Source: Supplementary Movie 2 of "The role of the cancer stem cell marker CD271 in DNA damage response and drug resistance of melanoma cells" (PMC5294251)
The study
The authors raise or lower the cell surface receptor CD271 (NGFR) in cultured human melanoma cells and test its role in gene expression, drug response and migration.

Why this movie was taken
It is one of a set of scratch wound assays comparing melanoma cells (A375 or MeWo) that stably express GFP-tagged CD271 with controls expressing GFP alone. The caption does not say which line or condition this is; A375 is likely from the order in the text, but CD271 or control is unsure. A dense cell layer was scratched with a pin tool and imaged in an Incucyte ZOOM with a 10x objective. Single panel: grey is the transmitted-light image; green is GFP (free or fused to CD271). Software overlays: yellow marks wound area, blue marks the migration front. Images were planned every 2 h for 2 days; the printed clock runs from day 0, 0:00 to day 2, 1:00 (28 frames). Scale bar 300 µm.

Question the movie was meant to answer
How do the cells at the wound edges behave over two days, and does the width of the cell-free gap change?

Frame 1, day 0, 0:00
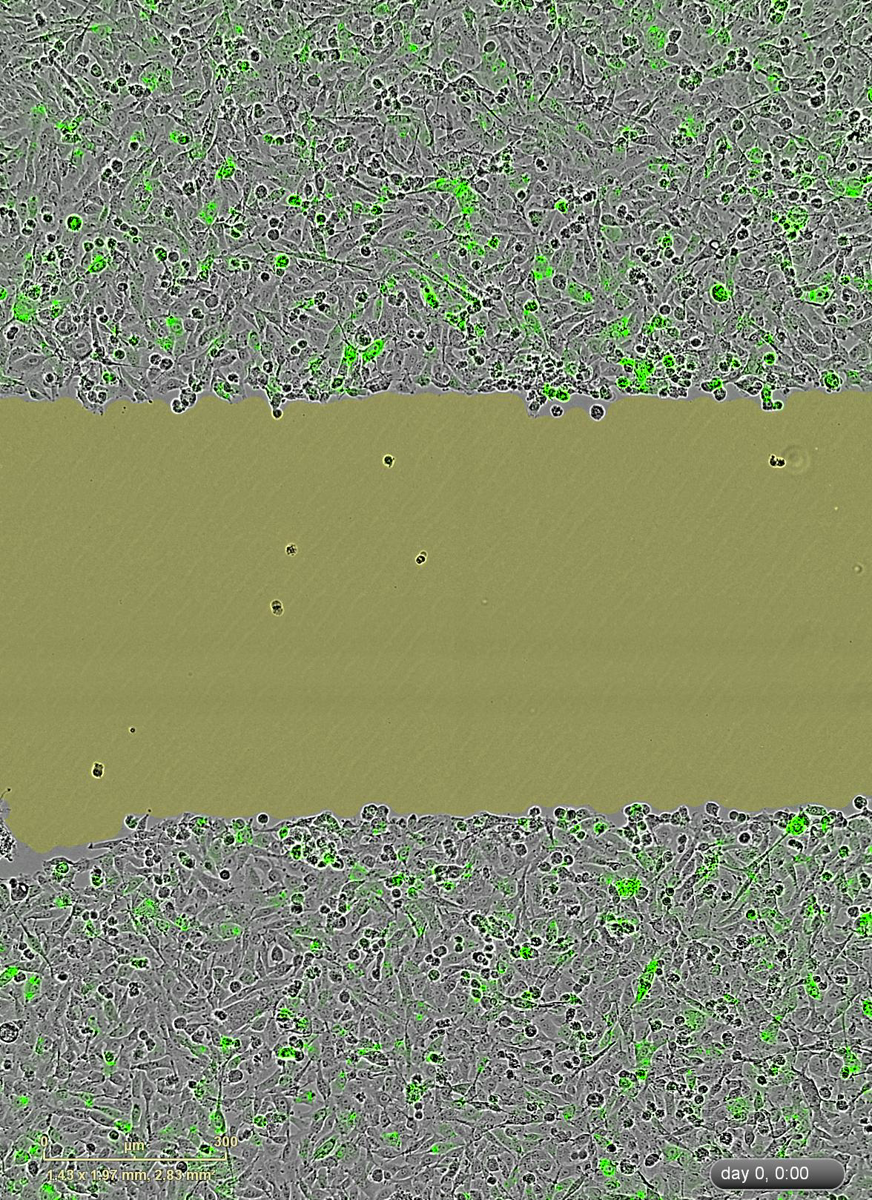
Human melanoma cells, probably A375, form two dense sheets facing each other across a strip from which the pin has torn their neighbours away. Melanoma cells derive from the melanocyte lineage and, in general, adhere to each other more loosely than epithelia do. Cells facing free space usually polarise, push out actin-driven lamellipodia, grip the substrate through integrins and crawl in, while division adds cells behind them. CD271, a neurotrophin receptor linked to neural crest-like states, could shift the balance between adhesion, migration and proliferation; the assay tests this by asking whether the gap narrows. In scratch assays on melanoma cells, forced CD271 has been reported to speed entry into the wound (PMC7564075).

At this moment the response has not visibly begun. The margins are nearly straight and about 700 µm apart, and border cells show no broad protrusions into the gap, which holds only a few rounded cells or remnants, probably dislodged by the scratch. Behind the margins, spindle-shaped and polygonal cells are packed tightly, with many round, refractile cells among or on top of them; these could be mitotic, loosely attached or dying, and one frame cannot separate these. GFP is strong in only a scattered minority, so expression is uneven. In several of these cells it gathers in clumps beside the nucleus, which hints at a receptor fusion moving through membrane compartments, but other cells look evenly filled, so the condition stays unsure.

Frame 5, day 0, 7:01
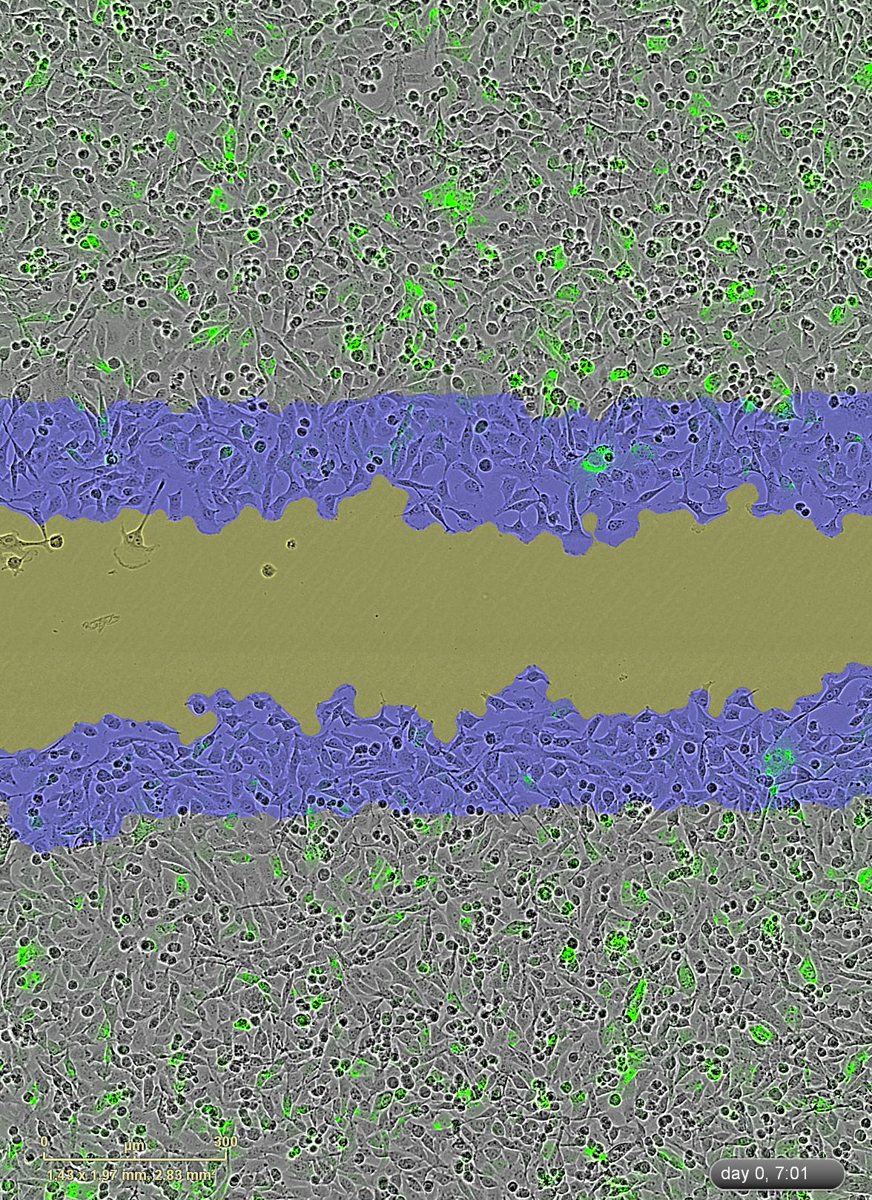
The melanoma cells on both margins have switched from packed sheet to active crawling, and the gap has roughly halved, from about 700 to about 320 µm. Within the first hour border cells flatten into the space with broad lamellae, probably driven by Rac- and Arp2/3-dependent actin. Both fronts then advance, but closure seems to slow from roughly 65 to nearer 30 µm per hour (both sides combined) by the end, perhaps as cells spread apart and lose a shared direction.

The advancing zone is looser than the sheet behind, with spindle and polygonal cells separated by gaps. The margins become scalloped, and a few cells extend ahead, one trailing a long tail, which fits individual-style migration with weak adhesion. Seven hours is too short for division alone to produce this advance.

One doublet I called a probable remnant had flattened by 1:00, so at least some stranded cells were alive. Some GFP-bright cells have entered the zone, but the overlay prevents comparing expression with speed.

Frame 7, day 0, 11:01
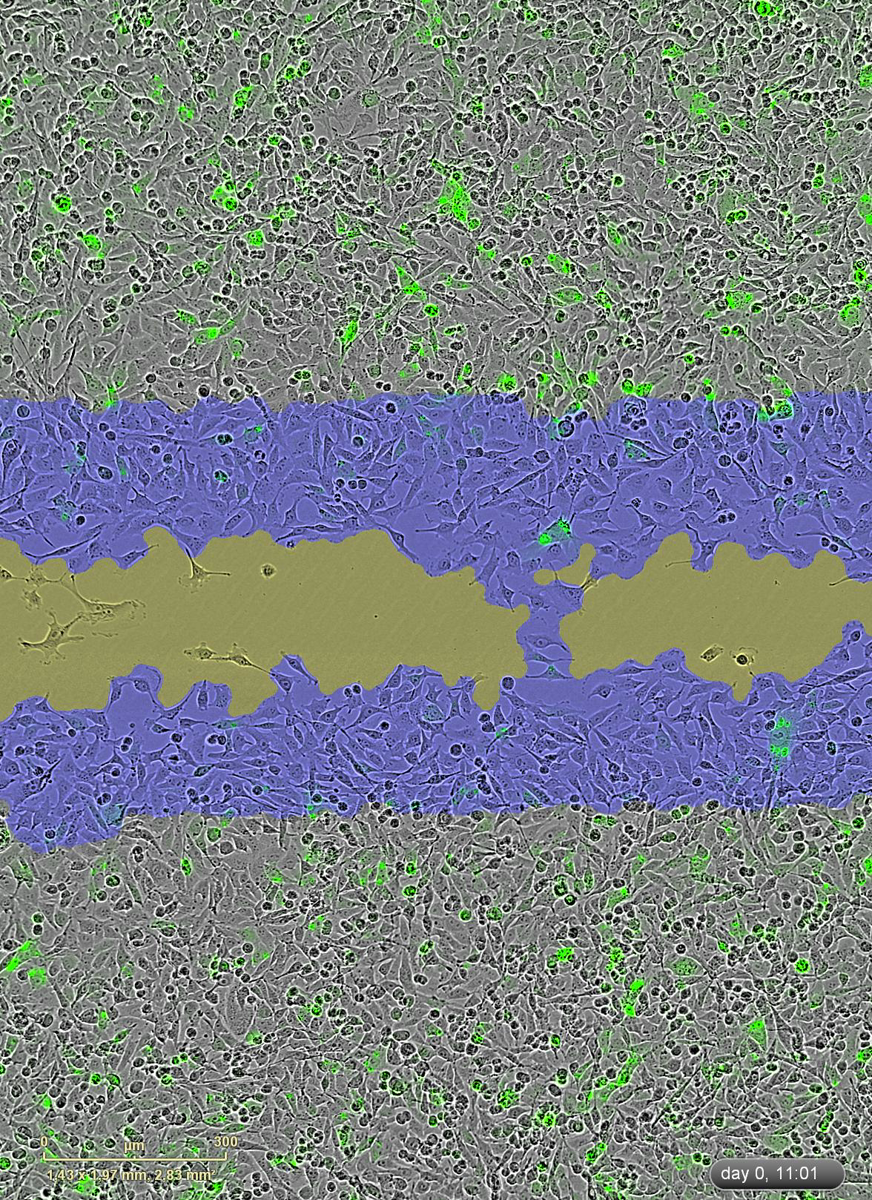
The melanoma cells keep crawling in and make their first link across the wound, which shrinks on average from about 320 to roughly 190 µm. That is still about 30 µm per hour for both sides combined, so the earlier slowing has not continued.

By 9:01 a few cells lie in the open gap, where an outlying cell had projected from the lower margin; they probably detached from it, though settling from the medium is possible. By 11:01 a tongue from the upper margin has reached the cells at this spot. The thin bridge therefore seems to form by stepping stones, and proximity here does not show that junctions have formed. Elsewhere, stranded cells spread into star and spindle shapes, while one stays round and still and may be dead.

One GFP-bright cell behind the tongue stretches toward the gap and travels about 140 µm, whereas another in the opposite zone moves little, so brightness alone does not predict speed in these two cells.

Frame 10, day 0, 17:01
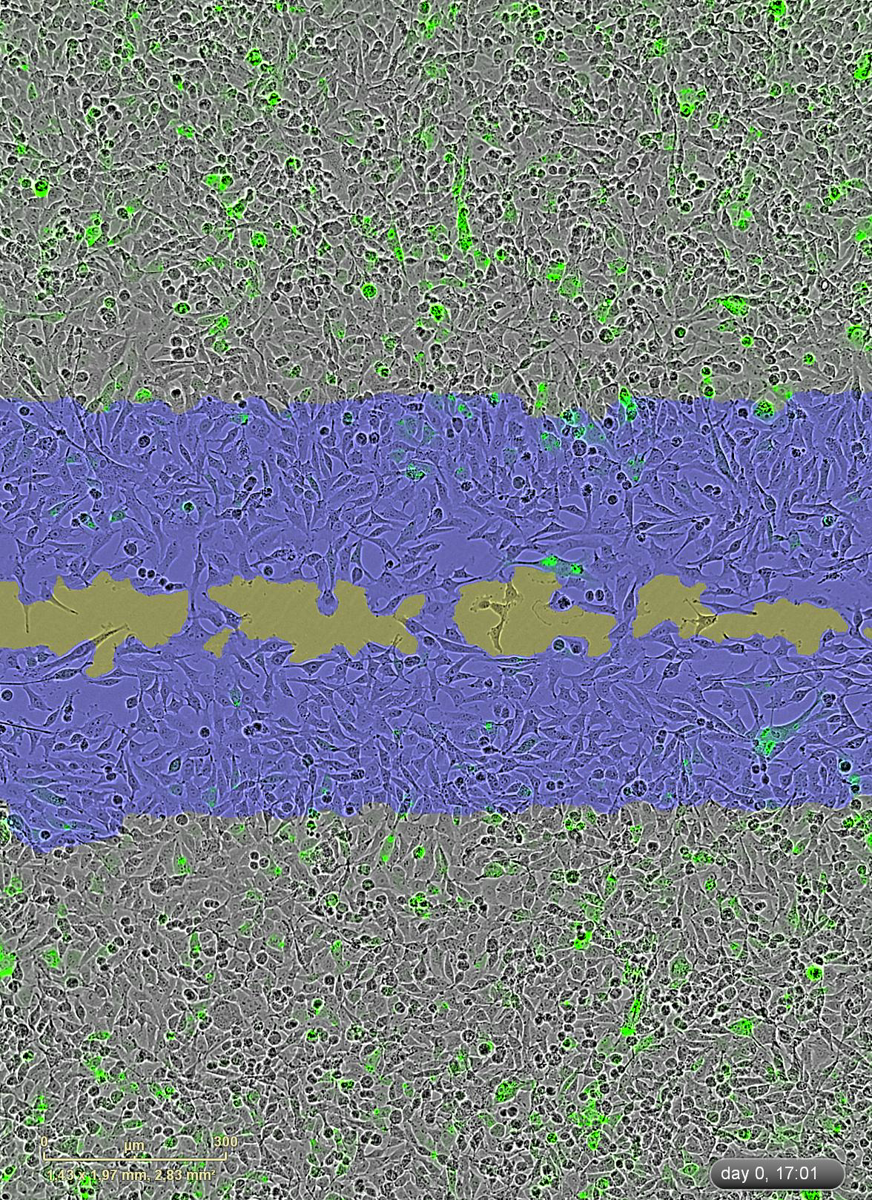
The melanoma cells are now closing the wound at several points, but unevenly. Average gap width falls from about 190 to roughly 65 µm: about 30 µm per hour for both sides combined until 13:01, almost nothing by 15:01, then about 30 again. Because the pace recovers, the pause is unlikely to be simple contact inhibition; it coincides with the loss of the first bridge, when many cells are scattered in the gap and are not scored as front.

The bridge no longer spans the gap at 13:01, and at 15:01 only a loose string of cells lies there. By 17:01 new bridges divide the gap into separate openings. This making and breaking fits weakly adhering cells, although the overlay partly decides what counts as joined. Bare patches also remain inside the zone scored as closed. The round, still cell that I thought might be dead stays round and in place as the upper front reaches and surrounds it, so the front can advance around an unresponsive cell.

Beside the upper margin, a round doublet and a short row of small round cells appear by 17:01 where no round cells lay two hours before. These are probably recent divisions, so proliferation may now help fill space. The GFP-bright cell advances until 13:01, then lies along the margin and stalls.

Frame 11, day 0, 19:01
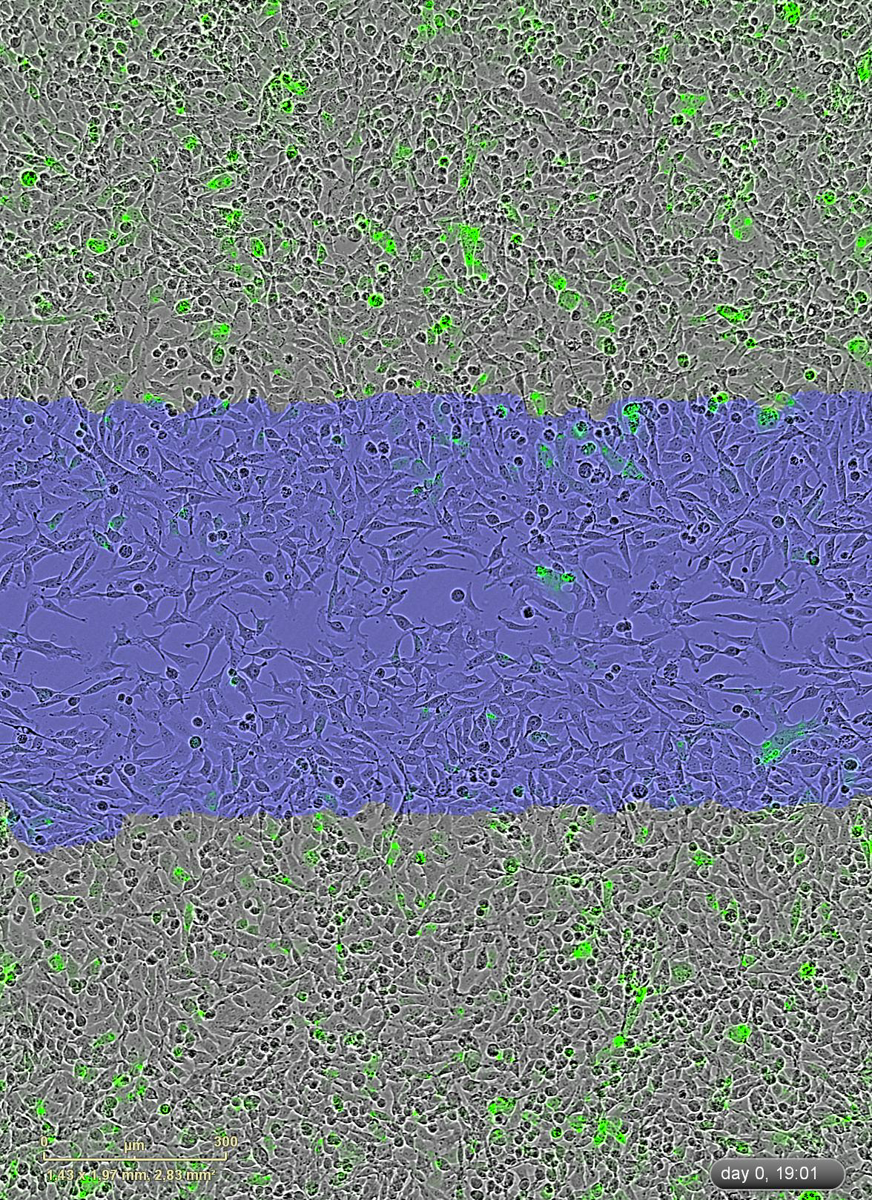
The melanoma cells from the two sides now meet and intermingle along much of the wound, but they have formed a sparse network, not a sealed sheet. The software scores the gap as closed at 19:01, yet bare patches, some still roughly 100 µm across, persist between the cells. The drop from about 65 µm to zero needs no burst of migration: it matches the pace of the preceding two hours, about 30 µm per hour, and the last step also depends on remaining patches no longer being scored as gap.

Star-shaped cells with several thin processes now occupy what was open space, and spindle cells along the midline often lie parallel to the wound. Both shapes fit cells that have lost a single free edge to move toward and are being redirected by contacts, though junctions cannot be seen. A row of small round cells at the upper margin is largely replaced by spread ones, perhaps daughters re-flattening after division, though the two-hour gap prevents tracing them.

The GFP-bright cell beside the former margin hardly moves, so its stall continues.

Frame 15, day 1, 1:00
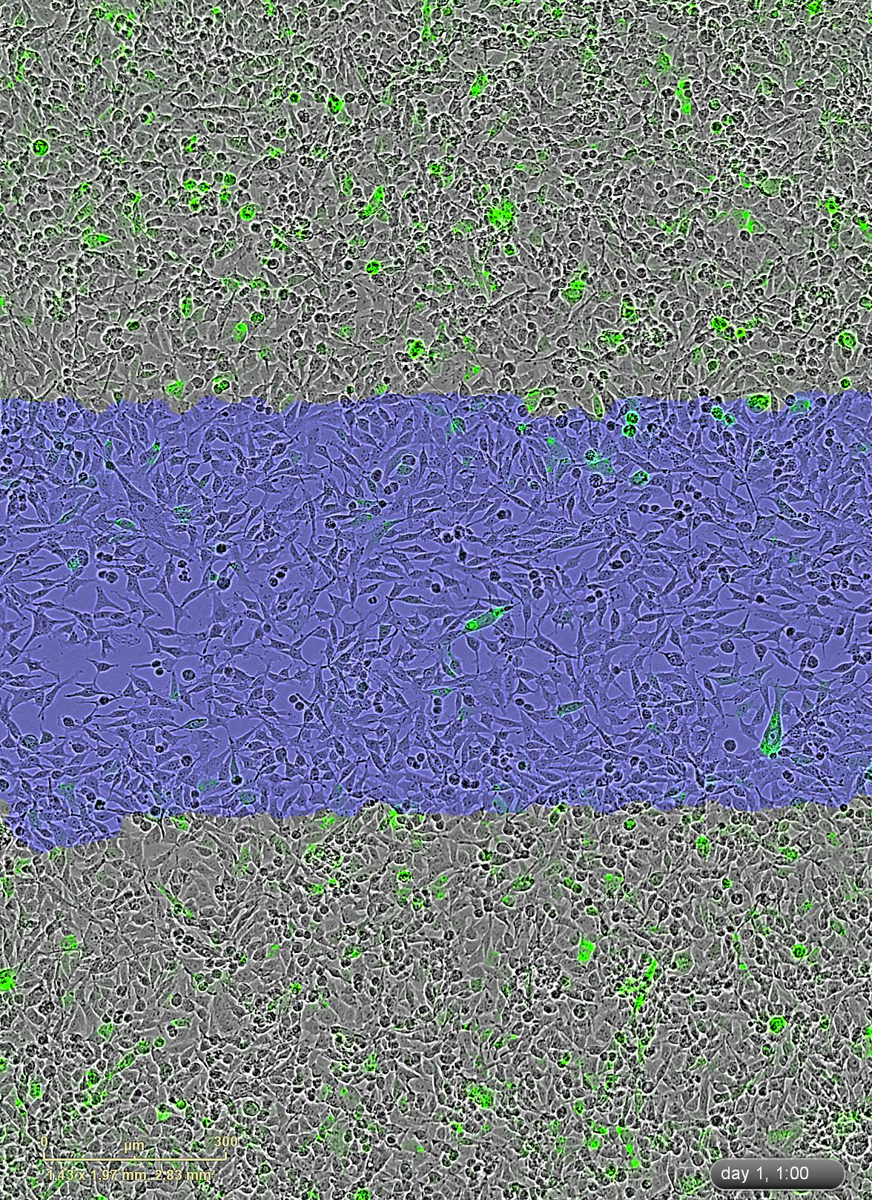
The melanoma cells are now filling in the network rather than advancing as fronts. Over six hours, spindle and star-shaped cells crowd the midline and the bare patches shrink and break up, though some openings remain and the middle is still sparser than the original sheets. The gap is closed only at the scale of the whole wound, without a continuous layer.

Cell movement clearly contributes. The GFP-bright cell I described as stalled resumes crawling, covering roughly 130 µm toward and along the midline by 23:01, then slows again as an elongated cell among neighbours, so its stall was temporary. The bright cell on the opposite side stays near its place but swings its long axis toward the midline, so polarity can change without much travel.

Division probably adds cells too: round pairs appear at several places inside the former wound. Some could instead be loosely attached or dying cells, and continued immigration from the dense sheets could also raise the density.

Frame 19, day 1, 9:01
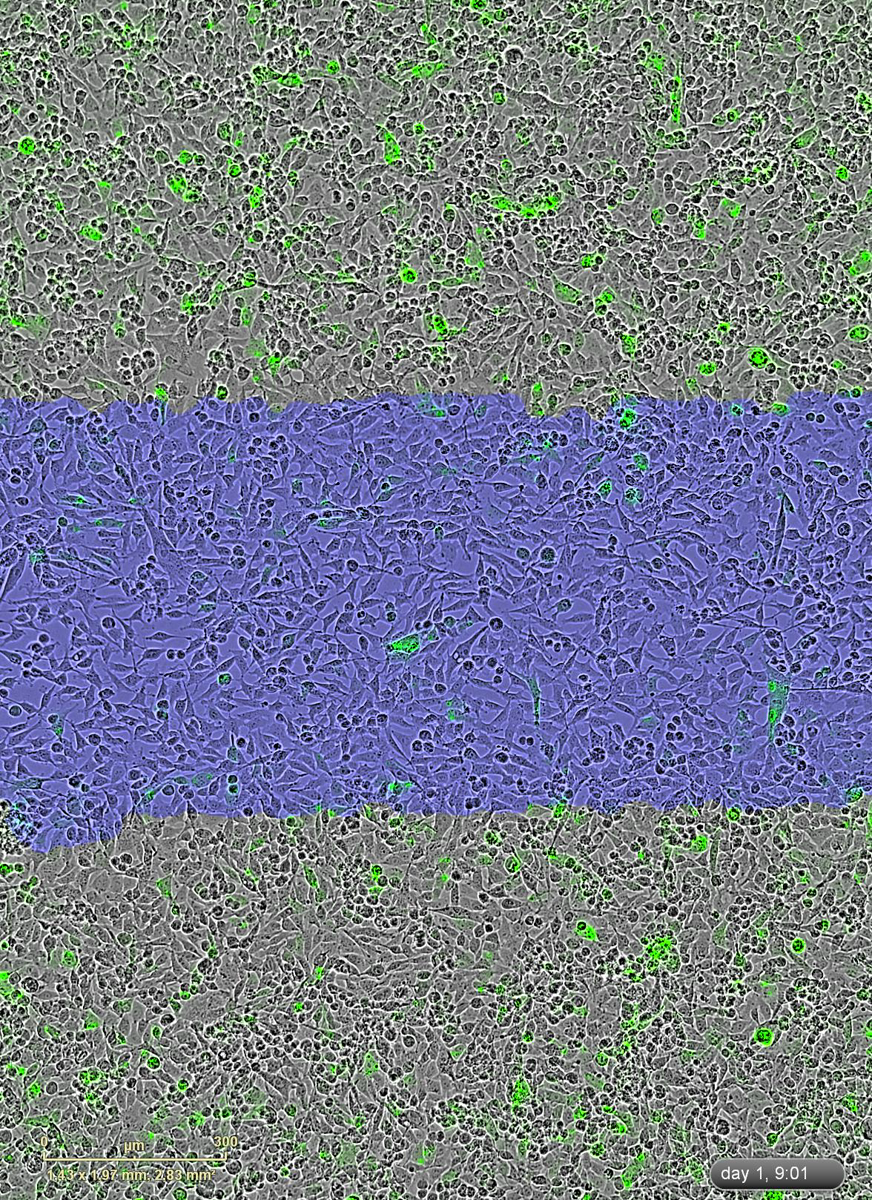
The melanoma cells keep packing the former wound. Over eight hours the remaining bare patches shrink to small gaps, yet the middle is still visibly looser than the sheets beside it. The software already scores the wound as closed, so it no longer reports this infilling.

Movement is now redistribution among neighbours. The midline GFP-bright cell crawls roughly 140 µm, mostly parallel to the wound and without a marked pause, so losing the free edge redirected it without stopping it. The bright cell on the opposite side stays elongated and shifts only about 40 µm toward the midline.

Round cells become more common inside the former wound. In the dense sheets their abundance stays about level, but they look more clearly gathered into small clusters that seem to lie on top of flat cells. Ongoing division with weak contact inhibition of growth would explain this, and A375 carries oncogenic BRAF. Crowding-induced detachment or death could look the same. Inside the wound, one cluster at 3:02 has largely dispersed by 5:01, which fits daughters re-spreading, though they cannot be traced.

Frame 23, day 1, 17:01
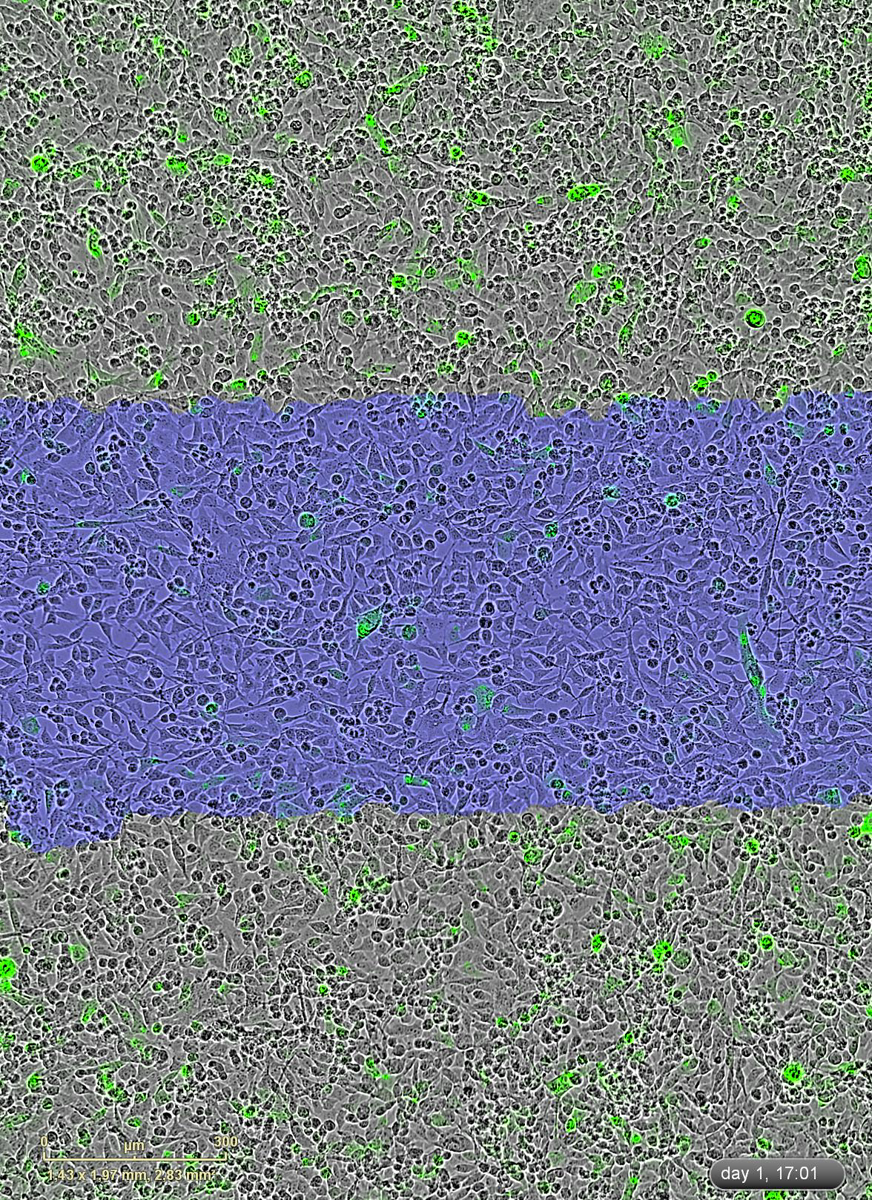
The melanoma cells have largely evened out density across the former wound, and crowding now dominates. Over eight hours the last small openings shrink further, long spindles in the middle give way to many shorter, polygonal cells, and round cells and clusters become common there too, as in the older sheets. Division and continued immigration could both contribute.

Roundness is not reliable evidence of division, however. One large, round GFP-bright cell in the upper sheet remains round in every frame while shifting about 65 µm. Mitosis usually lasts around an hour, so it is more likely loosely attached, perhaps enlarged or polyploid, or arrested.

The midline GFP-bright cell covers only about 65 µm, roughly half its previous distance, mostly between 11:01 and 13:01; neighbours probably restrict it. The opposite bright cell instead stretches from about 110 to 180 µm and shifts toward the midline, so crowding does not stop all movement.

